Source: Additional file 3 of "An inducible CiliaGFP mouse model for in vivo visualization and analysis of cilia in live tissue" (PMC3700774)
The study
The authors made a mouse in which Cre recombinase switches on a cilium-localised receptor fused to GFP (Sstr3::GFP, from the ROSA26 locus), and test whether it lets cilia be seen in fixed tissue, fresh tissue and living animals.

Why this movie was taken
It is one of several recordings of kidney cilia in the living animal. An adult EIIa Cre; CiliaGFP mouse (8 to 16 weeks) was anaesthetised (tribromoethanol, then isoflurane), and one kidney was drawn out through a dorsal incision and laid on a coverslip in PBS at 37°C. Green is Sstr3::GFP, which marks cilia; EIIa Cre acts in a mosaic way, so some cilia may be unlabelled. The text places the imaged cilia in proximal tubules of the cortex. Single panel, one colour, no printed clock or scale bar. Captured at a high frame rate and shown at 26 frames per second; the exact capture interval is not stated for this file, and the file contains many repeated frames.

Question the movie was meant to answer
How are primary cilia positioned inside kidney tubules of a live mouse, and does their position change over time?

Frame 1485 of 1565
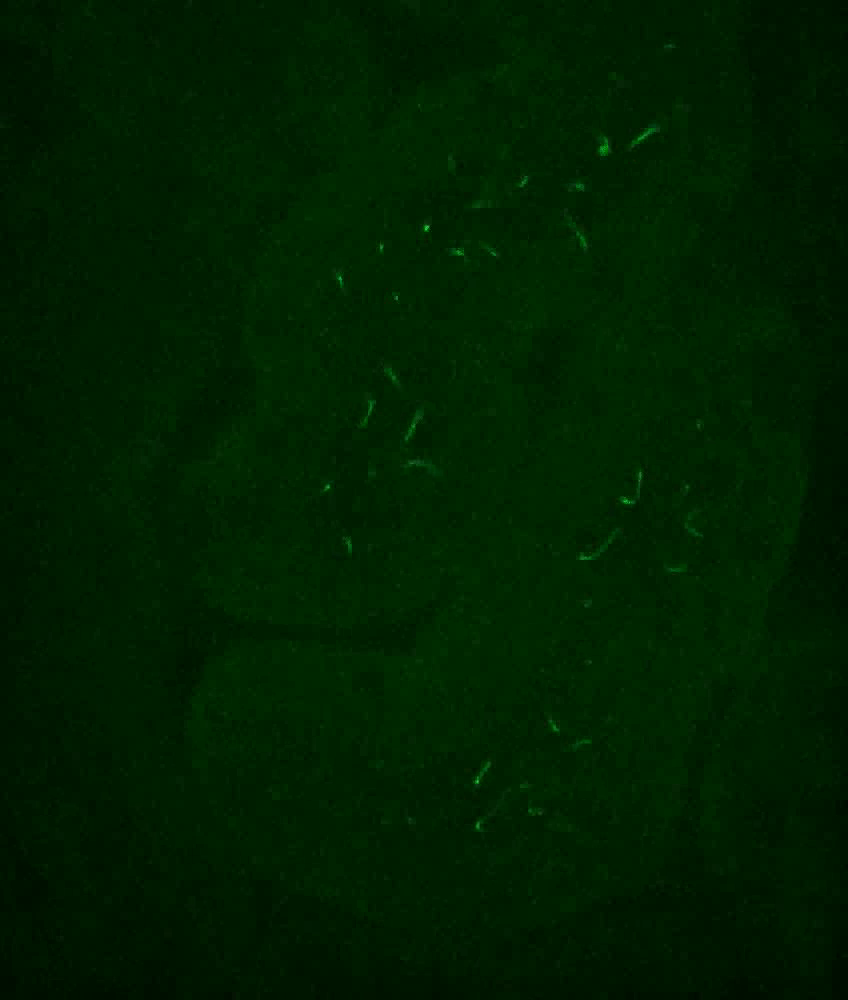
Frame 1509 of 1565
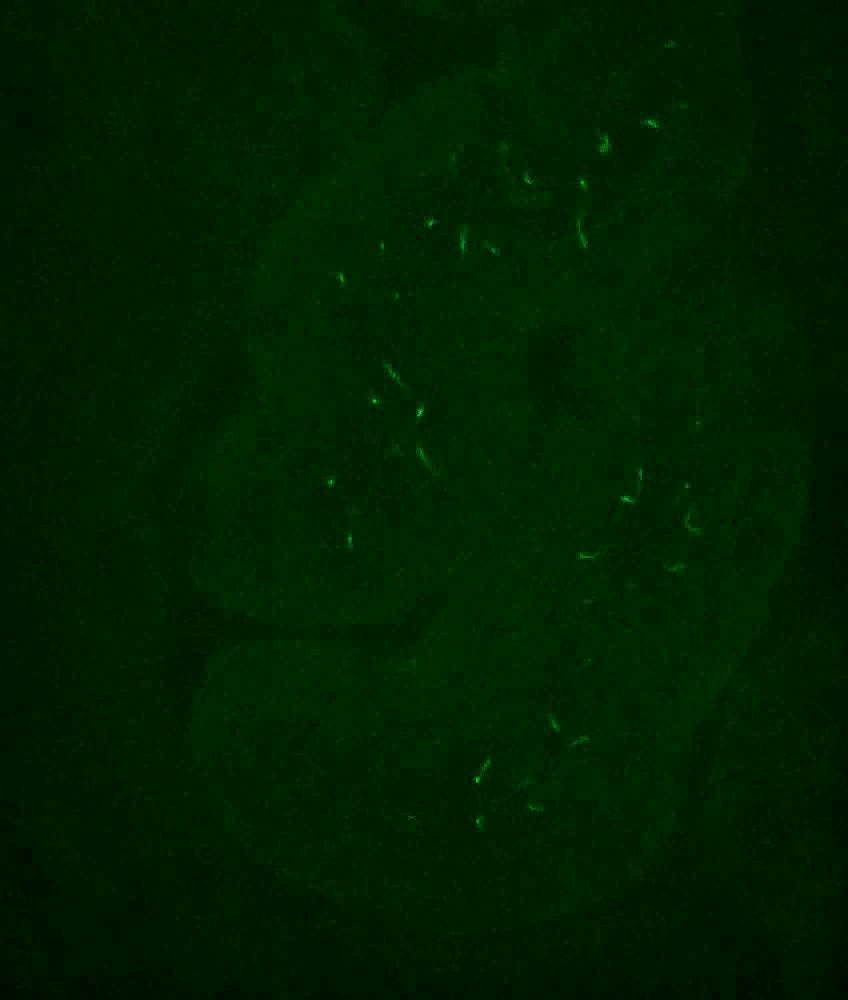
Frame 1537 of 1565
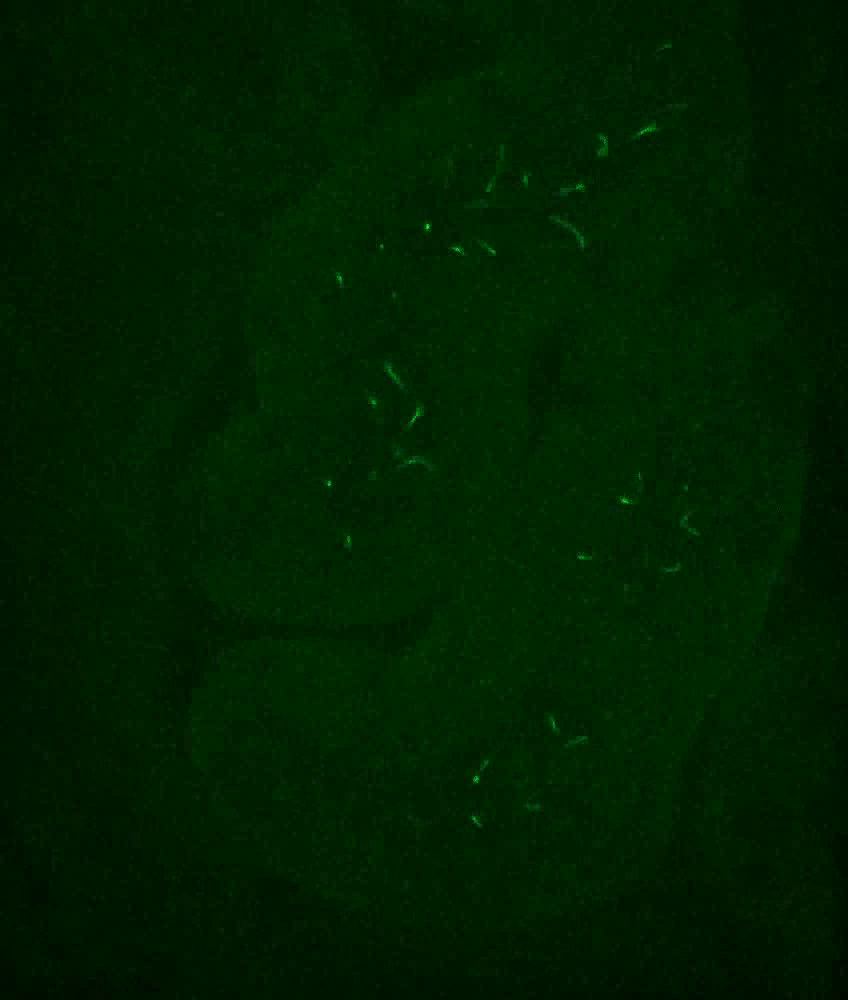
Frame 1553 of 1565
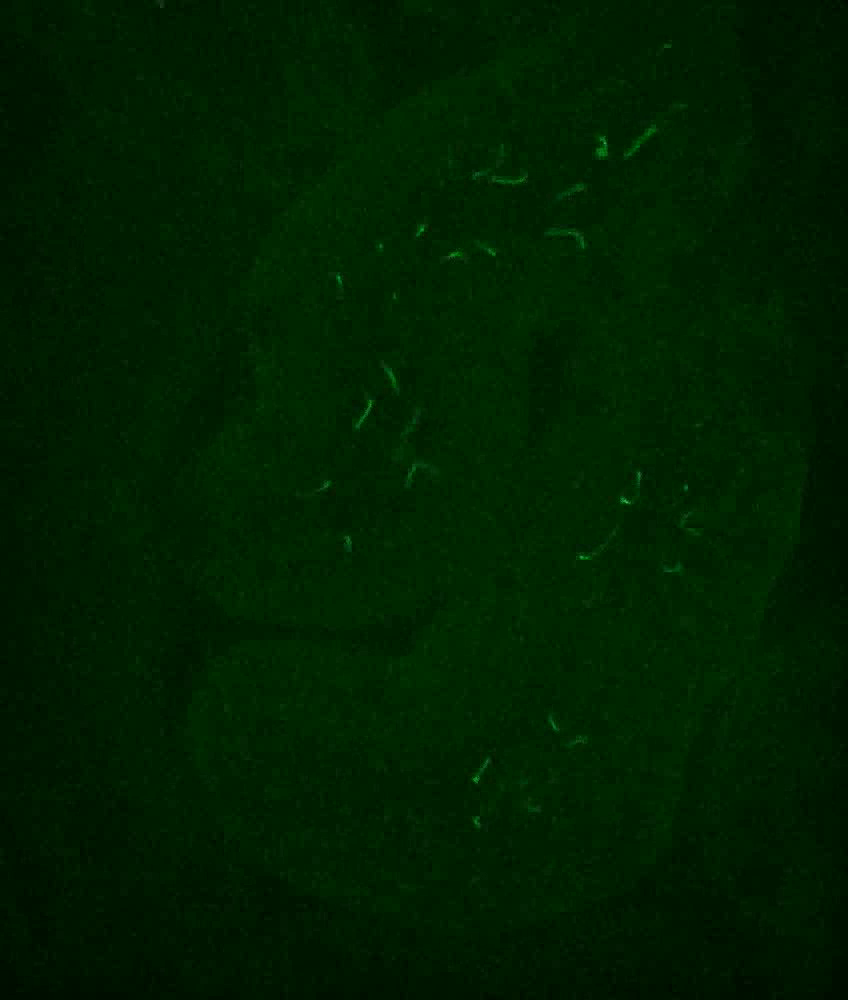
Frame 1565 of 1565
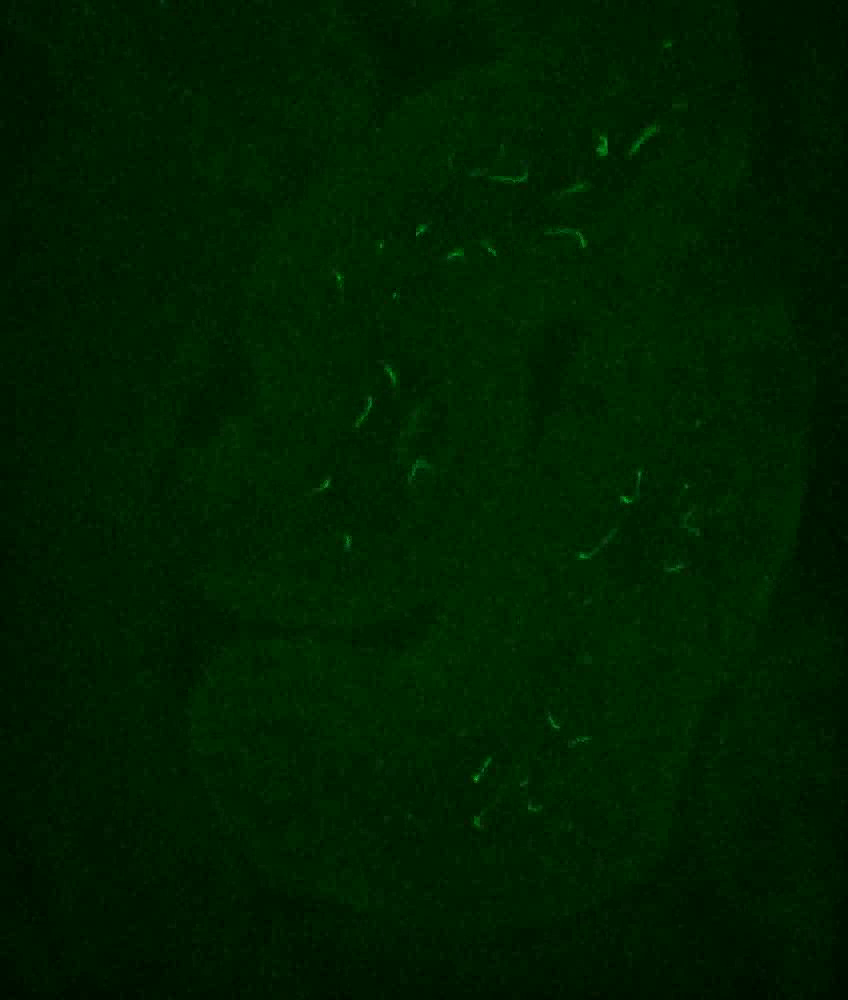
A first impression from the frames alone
Several cilia reverse their lean, which suggests a brief backflow and not just a stop. Seen: at 1509-1520 the middle-limb hook becomes an oblique shaft slanting opposite to its usual descending arm. The long straight cilium at the end of the upper limb shortens and takes the opposite tilt, the small crosswise cilium stands up and leans over, and the bent cilium curves slightly past upright. Inference: unloaded shafts should stop at their resting angle, so a lean beyond upright in several cilia suggests reversed flow. The alternative is that resting shapes are tilted and are normally hidden by the load. This matters because oscillatory or reversed flow is rarely considered in proximal tubules.

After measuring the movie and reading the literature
Kidney cilia briefly lose their lean together
Near the end of one recording from a live mouse kidney, 11 of 14 tracked hair-like cilia left their usual downstream lean together for about two seconds and then moved back, and a few appeared to tip past upright, which may mean that tubule fluid stopped and briefly ran backwards, although flow itself was not measured.

What cannot be tested comes first. There is no flow tracer, no depth stack and no zero-flow image of these cilia, so backflow itself remains an inference from one event in one movie.

What is seen: for most of the recording the cilia lie bent as if combed by the filtrate. From about frame 1490 they leave that posture together. In 11 of 14 tracked cilia the shift at 1513-1528 is at least 7 px and larger than at any earlier time; three hardly change. Seven of the 11 are back, or nearly so, by the end. Tissue moves by about a pixel, so drift is not the cause.

Whether they tip past upright is less general than the first reader thought. The hook does not show it: its oblique shaft is its own base-side arm, left visible when the outer arm unbends. The end cilium swings about 109 degrees and may simply stand near the wall normal. The crosswise cilium swings about 140 degrees and another, cilL, about 160. The long bent cilium changes the sign of its bend, from -54 to about +20 degrees; this holds in 15 of 18 choices of base, pivot and radius, and is zero or slightly negative in the other three. Seven of ten testable cilia swing more than 90 degrees and three swing 89-90, but the bases are inferred and the method inflates swings.

The oscillation movie gives a positive control: by the same stem test two cilia bend strongly to both sides (-67 to +77 and -93 to +102 degrees) and a third less evenly. The death movie does not settle the zero-flow posture. After its pulse signal is lost cilia hold curved or oblique shapes, then partly return, and the tissue shifts 2-4 px. A tilted resting shape is therefore a serious rival, supported by in vitro reports of initial shape and overcorrection.

The source already says that occasionally 'a cilium' in this file reverses, and it plots pulse-rate sweeps of other cilia (Fig 4); Fig 3 and Additional file 1 show no such event. It describes neither the collective episode nor backflow. Searches found no report of retrograde proximal tubule flow read from cilia, within open literature and word matching.

Verdict: the collective loss of lean is real; opposite lean is convincing in a few cilia, not all named. Loss of forward load about 90%; true reversal about 55%. Cause unknown; the kidney was exteriorised under deep anaesthesia.

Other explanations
(1) Flow only stopped, and cilia show tilted or curved resting shapes: about 37%. FOR: the items under AGAINST above; in vitro cilia have an initial shape and can 'overcorrect' after flow removal (PMC3555858). AGAINST: swings of about 140-160 deg in cross and cilL; two-sided bending in S4. Deciding test (same cilia at zero flow) not available: S5 is another field, has two static postures (205-300 and 360-386) and 2-4 px tissue shift.
(2) Projection or focus change: about 6%. FOR: single plane; right1 signal falls to 0.46, and one bottom shaft fades. AGAINST: tissue hardly moves; sign change in bent.
(3) Active motility: about 2%. The source argues against it because motion stops at death.
A breath, pressure drop, handling or tubule compression could be the upstream CAUSE; none can be tested here.

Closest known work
Nearest: PMC3700774 (opened, source). Same: reversal of 'a cilium' in this file and pulse-rate back-and-forth in S4. New here: that 11 of 14 tracked cilia shift in one event, with its time course, and a possible, unproven flow reversal.
PMC3700750 (opened in passages, commentary): 'pulsatile and coordinated back and forth motion'; no flow reversal in passages read. PMC8533031 (opened in passages): models pulsatile tubule flow and cites the source; no retrograde event in passages read. PMC3555858 (opened, in vitro): initial shape and overcorrection; supports the resting-shape rival. PMC13574157 (word search inside: no match). PMC2670312, PMC10620968 (abstracts only): nephron oscillations, far slower in PMC2670312 (about 0.01-0.05 Hz).

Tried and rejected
Drift: rejected. Hook as reversal: rejected (swing 90 deg). cilLow as a proven 180 deg reversal: rejected, its axis stays near 90 deg and only the centroid moves, and the inferred base lies mid-shaft. mid1 and mid2 swings: weak, event shapes are near dots. small: suggestive shift through an end-on dot, but swing not testable. S5 as zero-flow reference: rejected. Earlier equal event in this movie: none. Exact pulse frequency: not trusted, every third frame only (Nyquist about 4.3 Hz). My first draft counted 10 of 14; the same criterion includes mid1, so 11.

